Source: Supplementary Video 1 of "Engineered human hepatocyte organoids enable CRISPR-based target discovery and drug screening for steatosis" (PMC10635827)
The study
The authors grow organoids from human fetal hepatocytes, use free fatty acids or gene editing to model steatosis (fat build-up in liver cells), and test candidate drugs and gene knockouts on them.

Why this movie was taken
It is part of the drug screen. The organoids are APOB−/− (CRISPR knockout; ApoB is needed to package triglyceride into VLDL particles for export), used as a genetic steatosis model. They are exposed to ACCi, an inhibitor of acetyl-CoA carboxylase, which converts acetyl-CoA to malonyl-CoA in lipogenesis. The image appears to be greyscale brightfield with no fluorescent marker; in brightfield the paper treats darker organoids as containing more lipid. A title card reads "Example 1" and gives a 78 h window (the caption says 3 days); further examples may follow in the same file. The last frame shows one organoid. Frame interval, drug dose and scale are not given, and no clock is visible in the two frames seen.

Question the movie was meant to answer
Does the appearance of APOB−/− organoids, including their lipid content, change during exposure to the ACC inhibitor, and if so, how and when?

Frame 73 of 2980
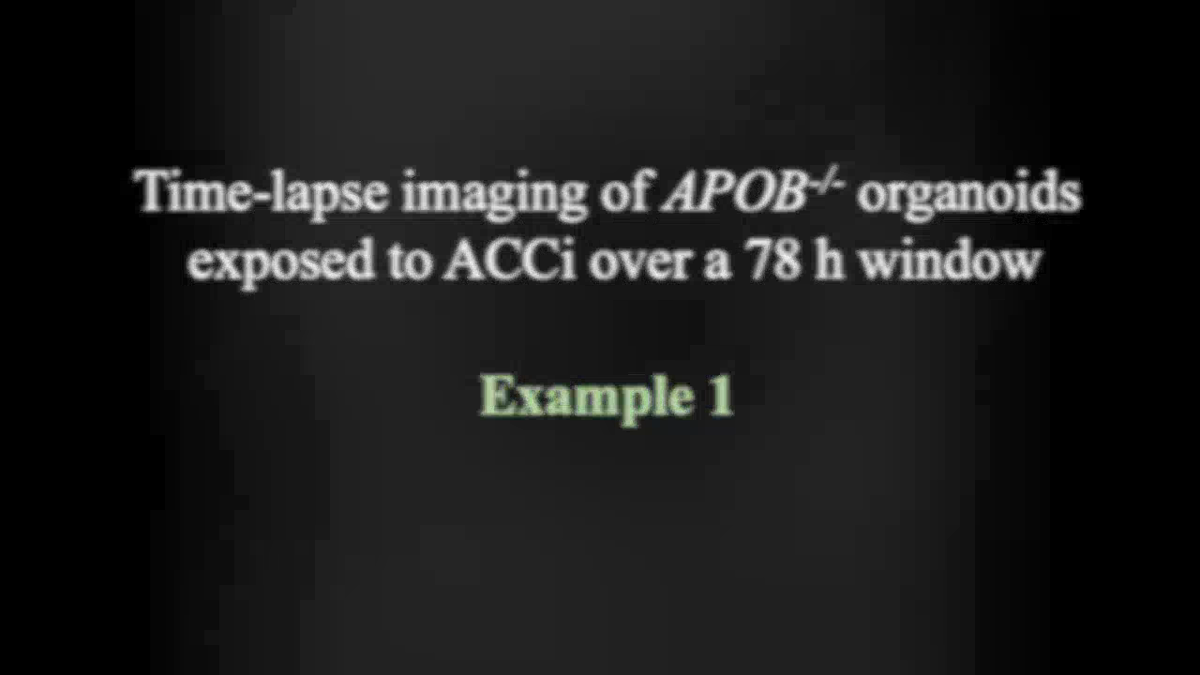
The organoids in this experiment are built from human fetal hepatocytes, which balance fat made or taken up against fat burned or exported. Hepatocytes normally esterify fatty acids into triglyceride, store it in lipid droplets, and load part of it onto ApoB for secretion as VLDL. Without APOB that exit is shut, so triglyceride made from the cells' own de novo lipogenesis should back up into droplets. Enough droplets scatter light and make an organoid look dark in brightfield, although thickness or dying cells can darken it too.

The inhibitor acts upstream. Acetyl-CoA carboxylase makes malonyl-CoA, the building block for fatty acid synthesis and also a brake on CPT1, which admits fatty acids into mitochondria. Blocking it should therefore slow fat synthesis and release fat oxidation, letting the stored pool shrink even though export stays broken. Because existing droplets must be lipolysed and burned, I would expect clearing over many hours to days, which suits the 78 h window.

The organoid's state cannot be read yet: this frame is the title card for Example 1, and the faint shading behind the text resolves no cells or droplets. Its starting darkness, the baseline for any drug effect, must come from the first clear frames.

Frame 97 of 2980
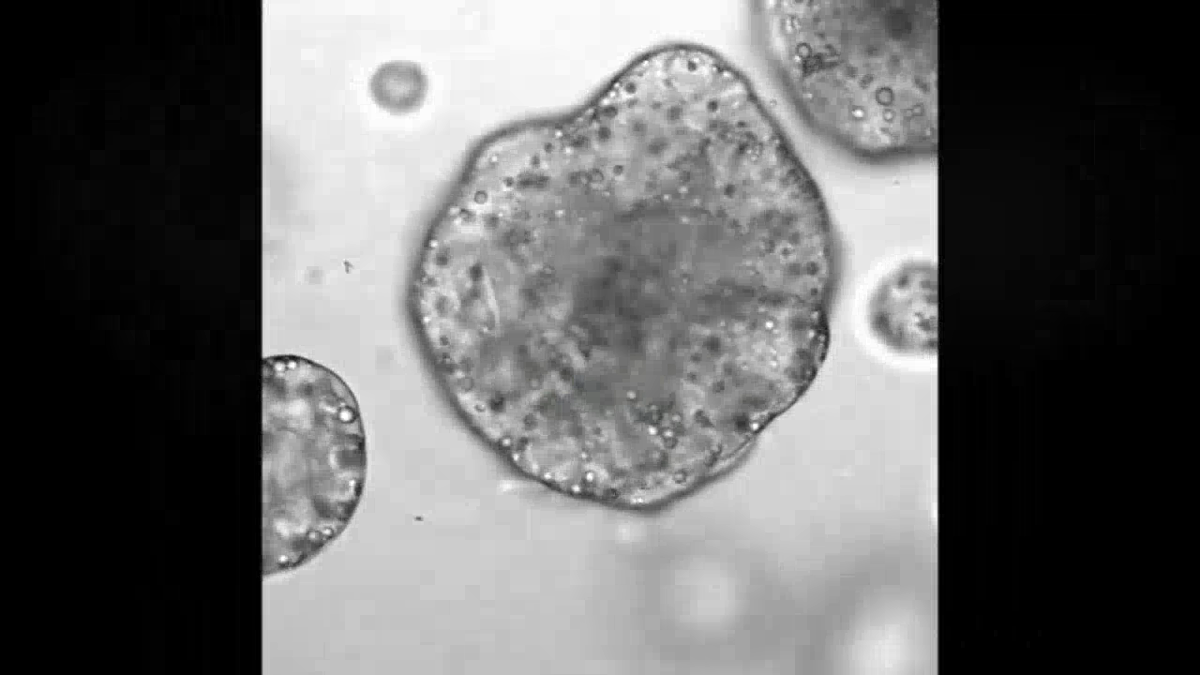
The hepatocytes already hold what is probably a large lipid store, as expected if they keep making triglyceride but cannot load it onto ApoB. Round, sharply edged inclusions fill the main organoid from rim to centre, and its neighbours carry them too, so the storage is not peculiar to one organoid. Lipid droplets are the likeliest identity, because their high refractive index makes them look dark or bright depending on focal depth. Without a lipid dye, some could be vacuoles or dying cells.

The cells remain joined in a smooth-edged, lobed mass, with no obvious shedding or break-up. The darker core cannot be read as extra fat alone, since light crosses more tissue there. Droplets near the thin rim are the better gauge of drug effect.

The organoid only emerged from the title card's dissolve, so no response to ACCi can be inferred. This is the visual baseline, though without a clock I cannot tell how long the drug has been present.

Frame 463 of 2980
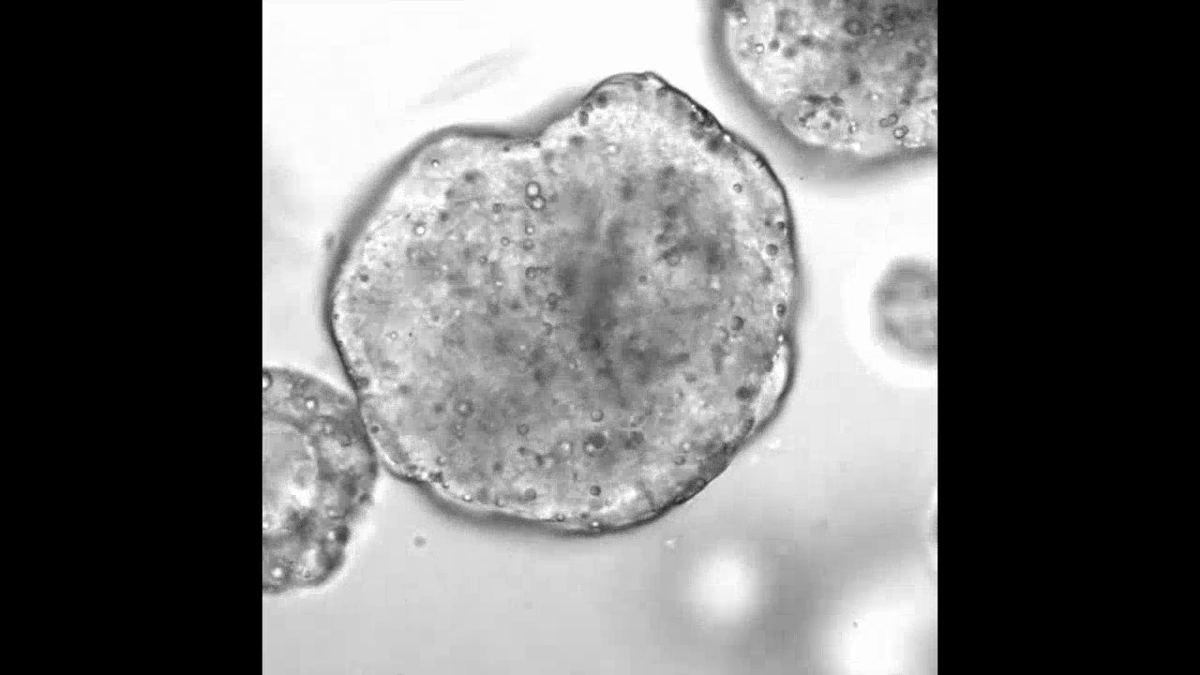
The hepatocytes appear to be drawing down their stored fat, the direction expected if ACC inhibition cuts lipogenesis and releases CPT1 so that fatty acids can be burned. The crowded inclusions of the main organoid thin out gradually, by roughly a third per unit area, leaving scattered, well-defined droplets in paler tissue. The thinning reaches the rim, where tissue depth matters least, and the upper neighbour also pales. The background brightens by only about 5% while the organoid's interior brightens by about 20%, so most of its paling is real, but its outline also spreads by roughly a sixth, and flattening alone would let more light through. Clearance is partial: scattered droplets remain, and so does a dark core, now drawn out into a streak.

The tissue stays intact as it clears, which argues against cell death as the cause. The organoid shifts toward its smaller neighbour until their edges meet, while its upper lobe first narrows into a knob and then merges back into the outline, probably through cell rearrangement. Inside that smaller neighbour a pale, round, walled compartment becomes distinct, probably a fluid-filled lumen enclosed by droplet-bearing cells, or a cavity coming into focus. Without an untreated control here, the clearing cannot be assigned to the drug alone.

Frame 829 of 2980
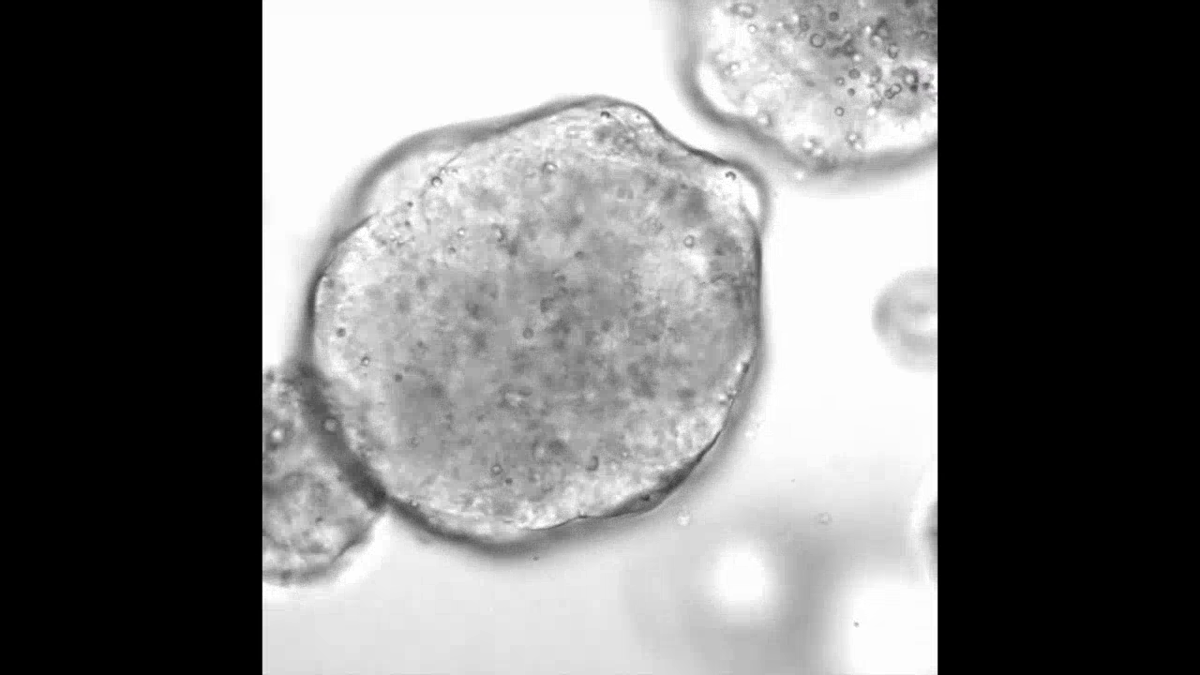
The main organoid's hepatocytes may still be losing droplets, but the overall clearing levels off. Its larger, sharply bounded droplets become gradually scarcer, including near the rim, leaving mostly small or faint ones, and the dark central streak spreads into a broader, mottled grey. Against the steadily brightening background, however, the interior stops paling about halfway through and then dims very slightly, so the lighter look late on is not evidence of further fat loss. Softer focus would also hide small droplets. If real, the levelling would suit a pool in which lipolysis and oxidation have come closer to balance with remaining triglyceride synthesis. The outline swells a little and then draws back, so lasting growth or spreading does not explain the scarcer droplets.

The neighbour at the upper right still shows many crisp droplets, so clearance may be uneven between organoids, although it may also be better focused.

The tissue remains cohesive and mobile. Bulges along the right rim rise and then largely smooth out, probably through cell rearrangement and cortical tension. The organoid presses against or overlaps its smaller neighbour along a broadening dark boundary, and the neighbour's pale round compartment loses its outline as this happens, either because a lumen collapses under the contact or because it leaves the focal plane. Nothing shows that their cells have fused.

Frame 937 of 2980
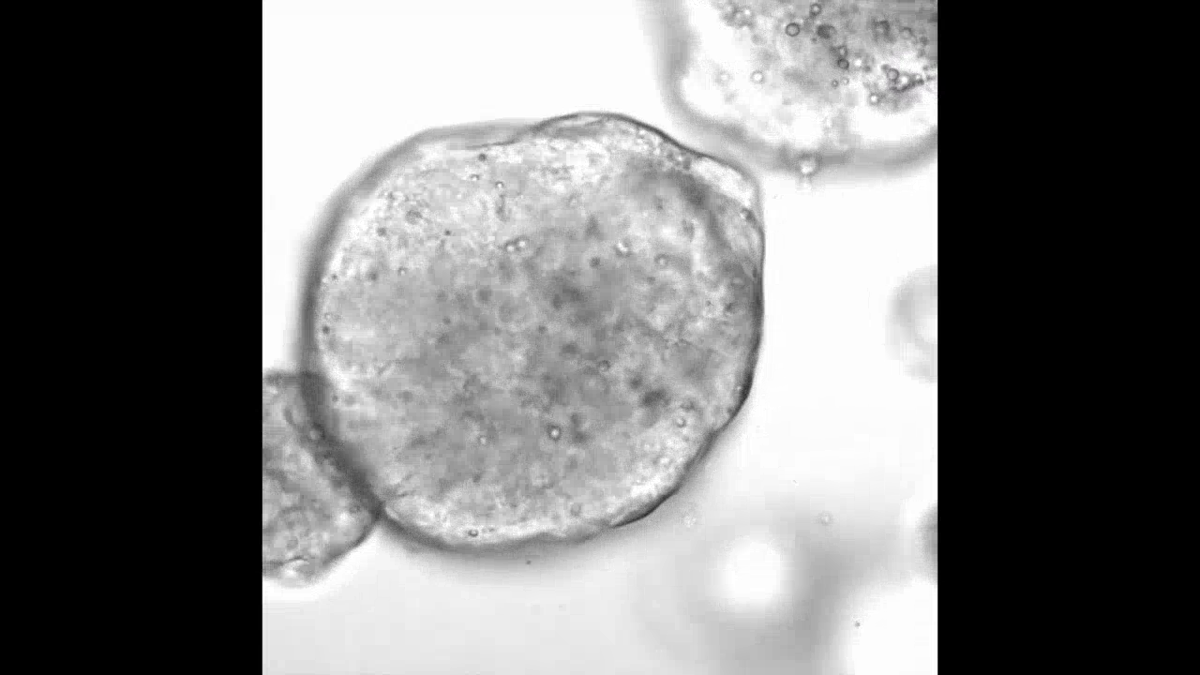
The main organoid's hepatocytes show little further net clearance, so fat depletion has probably slowed, leaving a pool that is small or harder to mobilise. Sparse small droplets remain, and one in the lower interior persists across much of the interval. The grey patch right of centre shifts with tissue movement and focus, so it is weak evidence of new fat.

In the upper-right neighbour, droplets become scarcer near the rim but remain crisp and fairly coarse deeper inside. Its peripheral cells may be clearing first, through better drug or oxygen access, though droplet movement, fusion or a focus shift could give the same pattern. A small round body also emerges from its lower edge and stays attached, possibly a bleb or an extruded cell; one such event does not indicate general toxicity.

The main organoid's left shoulder smooths into a rounder contour, consistent with cohesive cells under surface tension. Its border with the smaller neighbour stays distinct, favouring contact or overlap over fusion.

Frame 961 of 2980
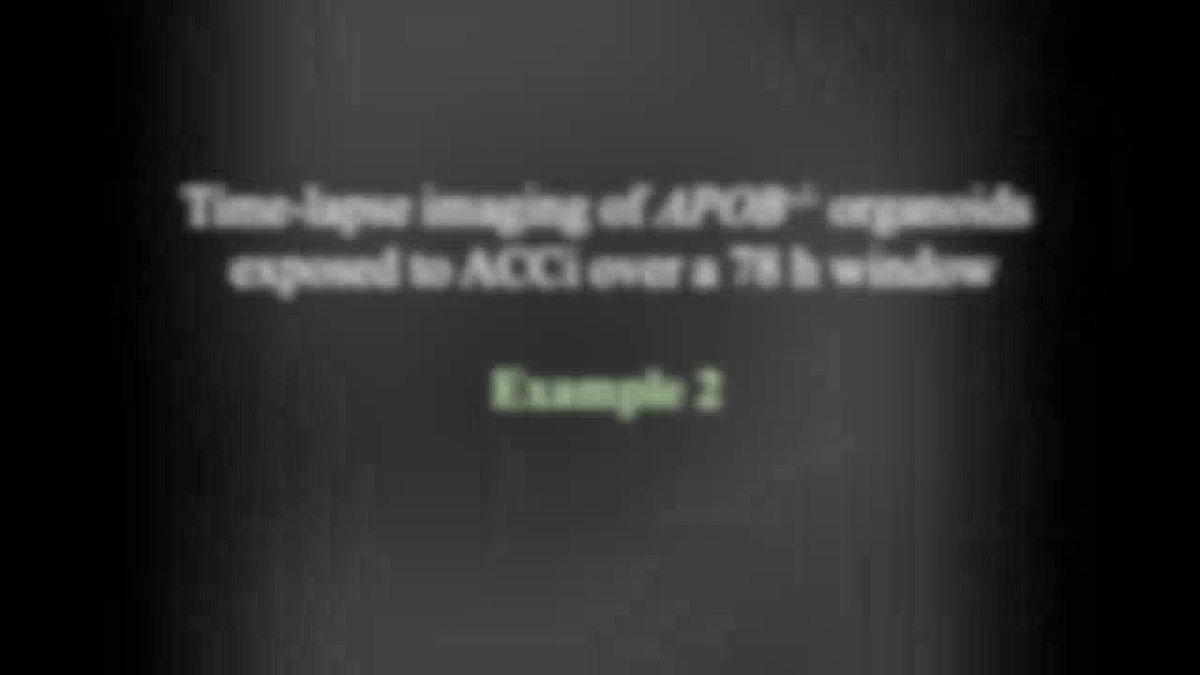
The hepatocytes show no new response here: Example 1 ends and dissolves into the title card for Example 2, so the final loss of droplets and rim detail is the transition, not sudden lipid clearance. The first organoid was last clearly seen intact, with sparse droplets, so whatever fat it lost left without the tissue breaking up.

If playback is even and spans the full 78 h, much of the visible thinning occurred within roughly the first day and a half. That pace would suit gradual lipolysis and oxidation of stored triglyceride after ACC inhibition, although neither process is measured. From about 45 h the interior no longer paled relative to the background, which supports the idea that depletion slowed, although softening focus in that stretch limits how much droplet scarcity can add.

Example 2 keeps the genotype and drug the same. It can test whether clearing recurs, but without an untreated APOB−/− control it cannot show that ACCi causes it.

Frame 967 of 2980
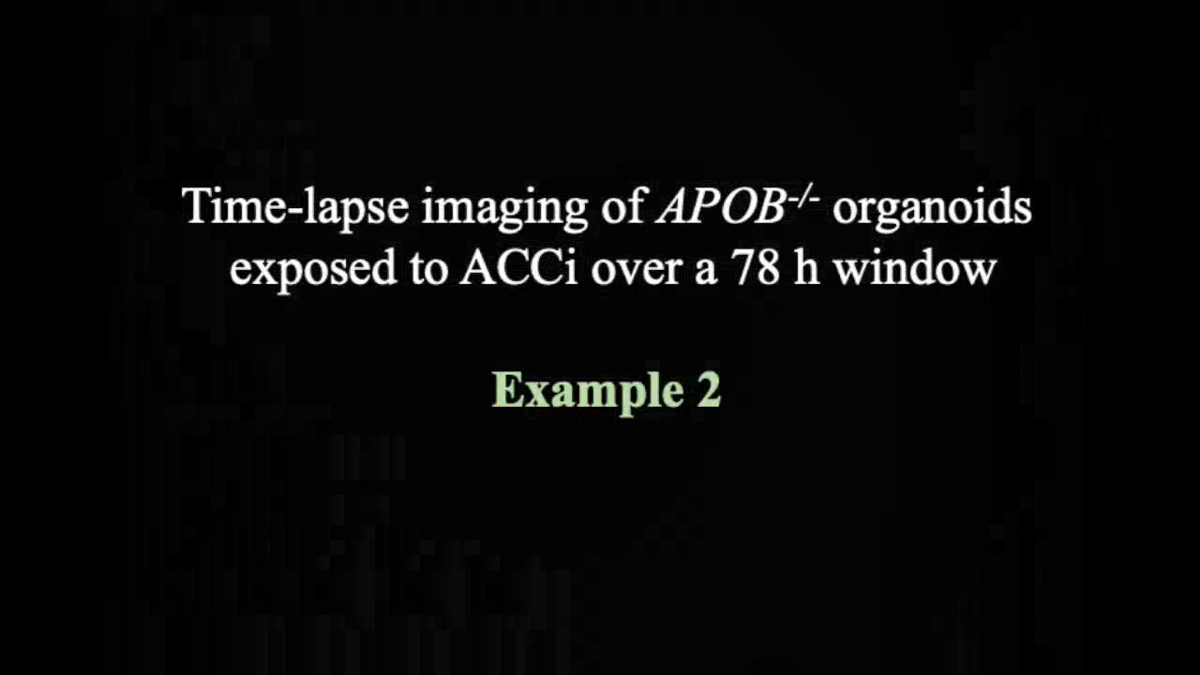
No hepatocytes are visible in this interval: the last trace of the first organoid has faded and only the Example 2 title card remains, so nothing can be added about lipid stores or drug response. The card confirms the same APOB−/− genotype, inhibitor and 78 h window, but not whether dose or time of drug addition match.

The second organoid's starting droplet load has to be judged afresh, because organoids can differ in size, thickness and stored fat even with the same export block. If its cells are drawing down triglyceride as the first organoid's probably did, crisp droplets should become scarcer gradually, including at the thin rim, while the tissue stays intact. Paling without droplet loss would point more to flattening, focus or illumination, and break-up or shedding would point to injury.

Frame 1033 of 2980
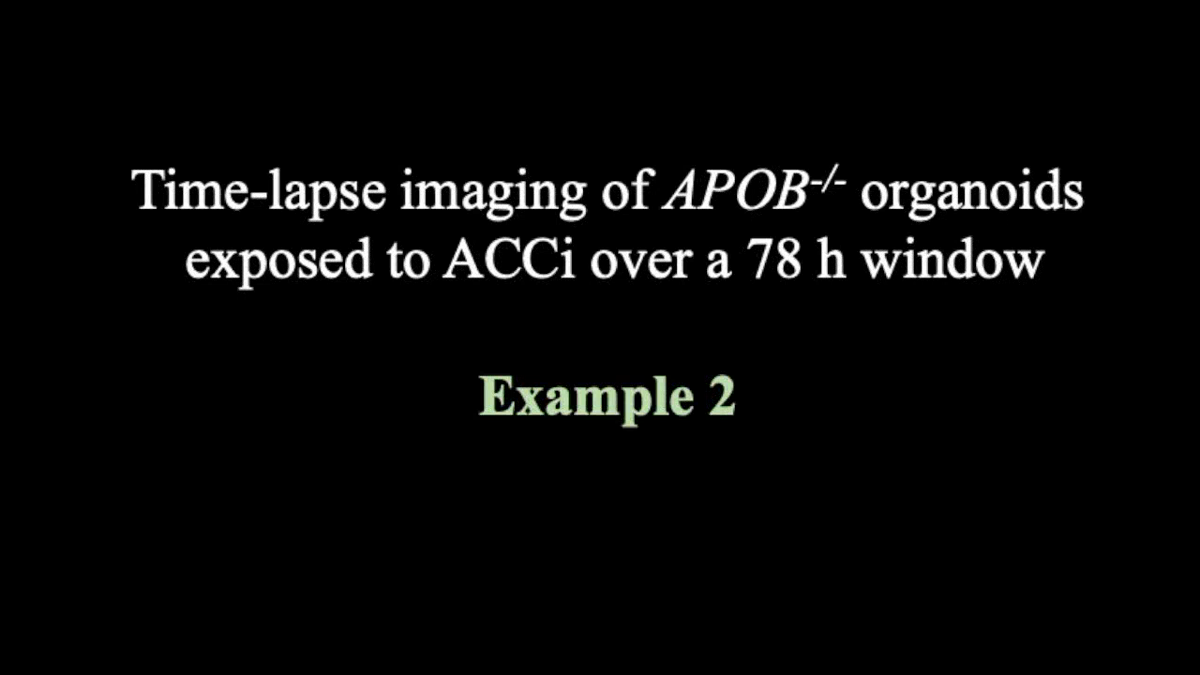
The second organoid's hepatocytes have not yet come into view: the Example 2 title card stays up throughout, so this interval shows nothing about fat storage, clearance or tissue health. The card takes up playback but no known culture time, so these frames should not be counted toward the 78 h of exposure, and any estimate of clearance rate for this example should start at its first clear organoid frame.

That first frame may not be a true pre-drug baseline. ACC inhibition can lower malonyl-CoA quickly in other hepatocyte systems, whereas stored triglyceride takes longer to be lipolysed and oxidised, so an organoid already exposed for a short time could still look full of droplets. The starting droplet load will therefore show how much fat remains to be cleared, not whether the enzyme is already blocked.

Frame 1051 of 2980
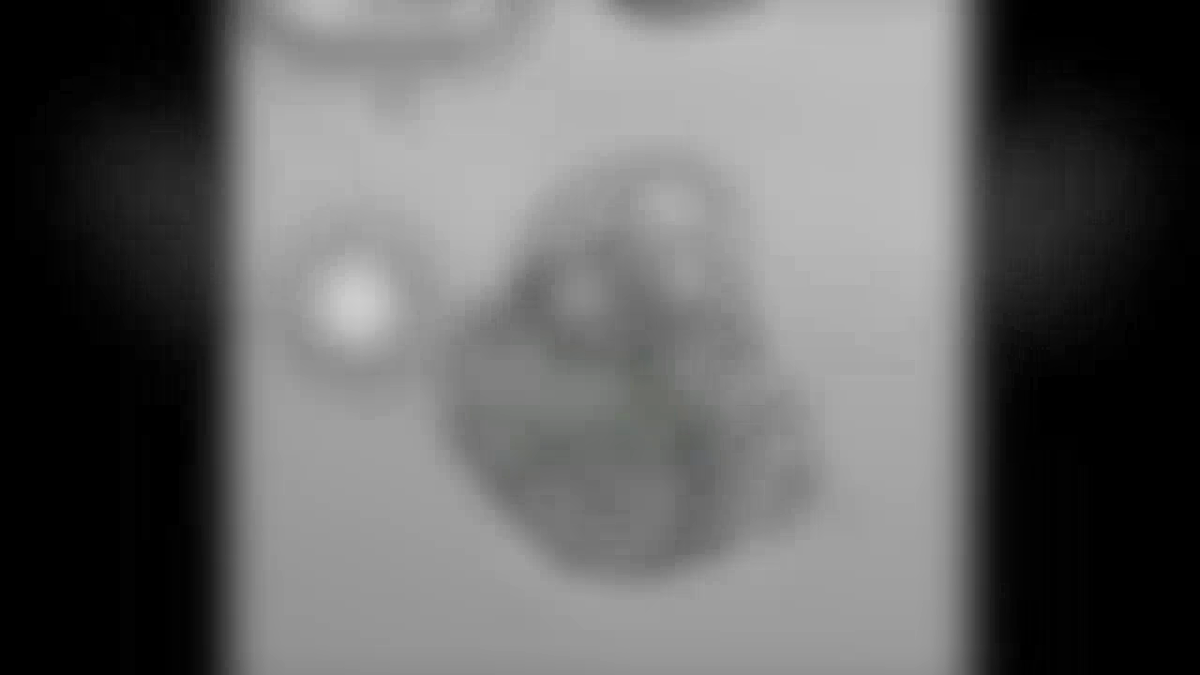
The second organoid's hepatocytes come into view as a joined mass, but their fat stores cannot be judged yet. The title card is still dissolving, so individual droplets are not resolved, and the emerging darkness and detail come from the transition rather than from fat accumulating.

The organoid has a broad lower body, a narrower upper lobe and a bulge on one flank, so it is probably uneven in thickness. Its lower body looks darker than the upper lobe, which could mean more stored triglyceride or simply more tissue in the light path. The paler rounded patches in the upper lobe could be large droplets, vacuoles, small lumens or cells above the focal plane.

A separate bright, haloed body beside it may be a small cyst or an out-of-focus rounded cell; nothing shows that this organoid shed it. Other bodies, possibly neighbouring organoids, lie partly in view and may allow comparison. The baseline should come from the first sharp frame.

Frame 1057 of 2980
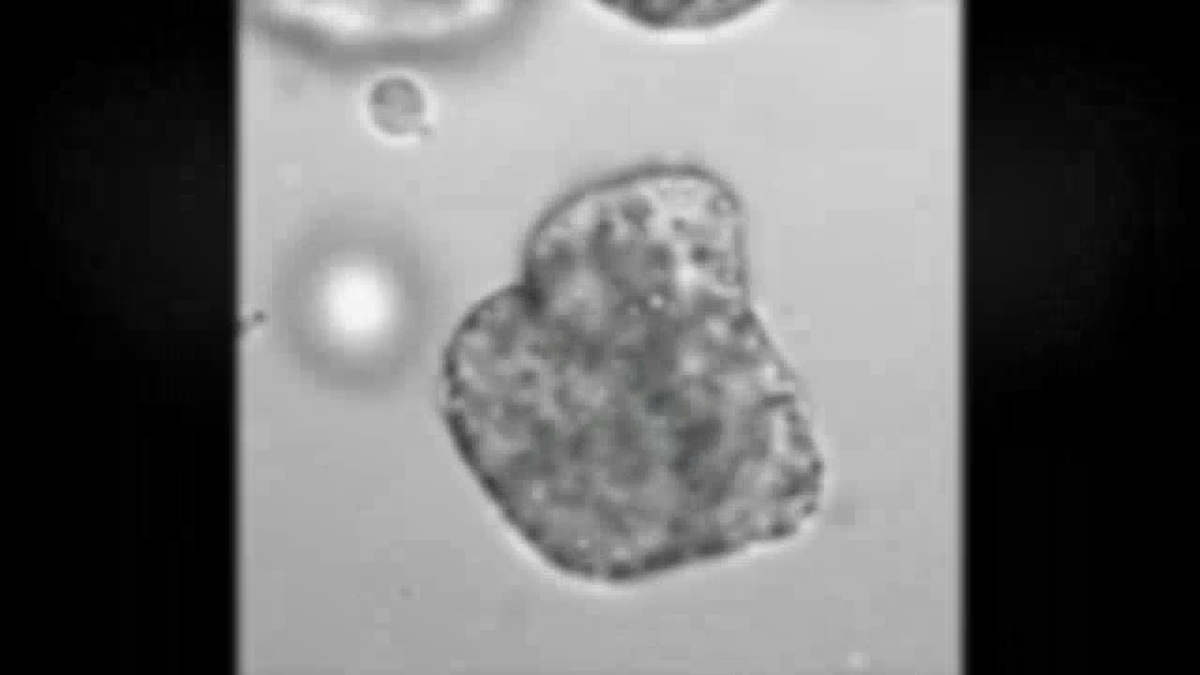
The second organoid's hepatocytes start with what is probably a substantial triglyceride store, as expected when fat cannot leave on ApoB. Dark inclusions mottle the broad lower body and stud its thin rim, where tissue depth explains less of the darkness. The dissolve is not quite over and still smears detail, so droplet size and separation cannot yet be compared with the first organoid's.

The upper lobe is paler, with discrete dark inclusions scattered through clearer tissue, so it probably holds less fat or is thinner. The pale patches I noted there now look mostly like clearer tissue between inclusions, rather than distinct large vacuoles or lumens.

The cells form a cohesive mass with a smooth edge and a notch between lobe and body. A small round body lies separately nearby, perhaps a single cell. The sharpening is the dissolve ending, not a drug response; it fixes the starting shape and the broad pattern of darkness, while the droplet baseline needs a fully sharp view.

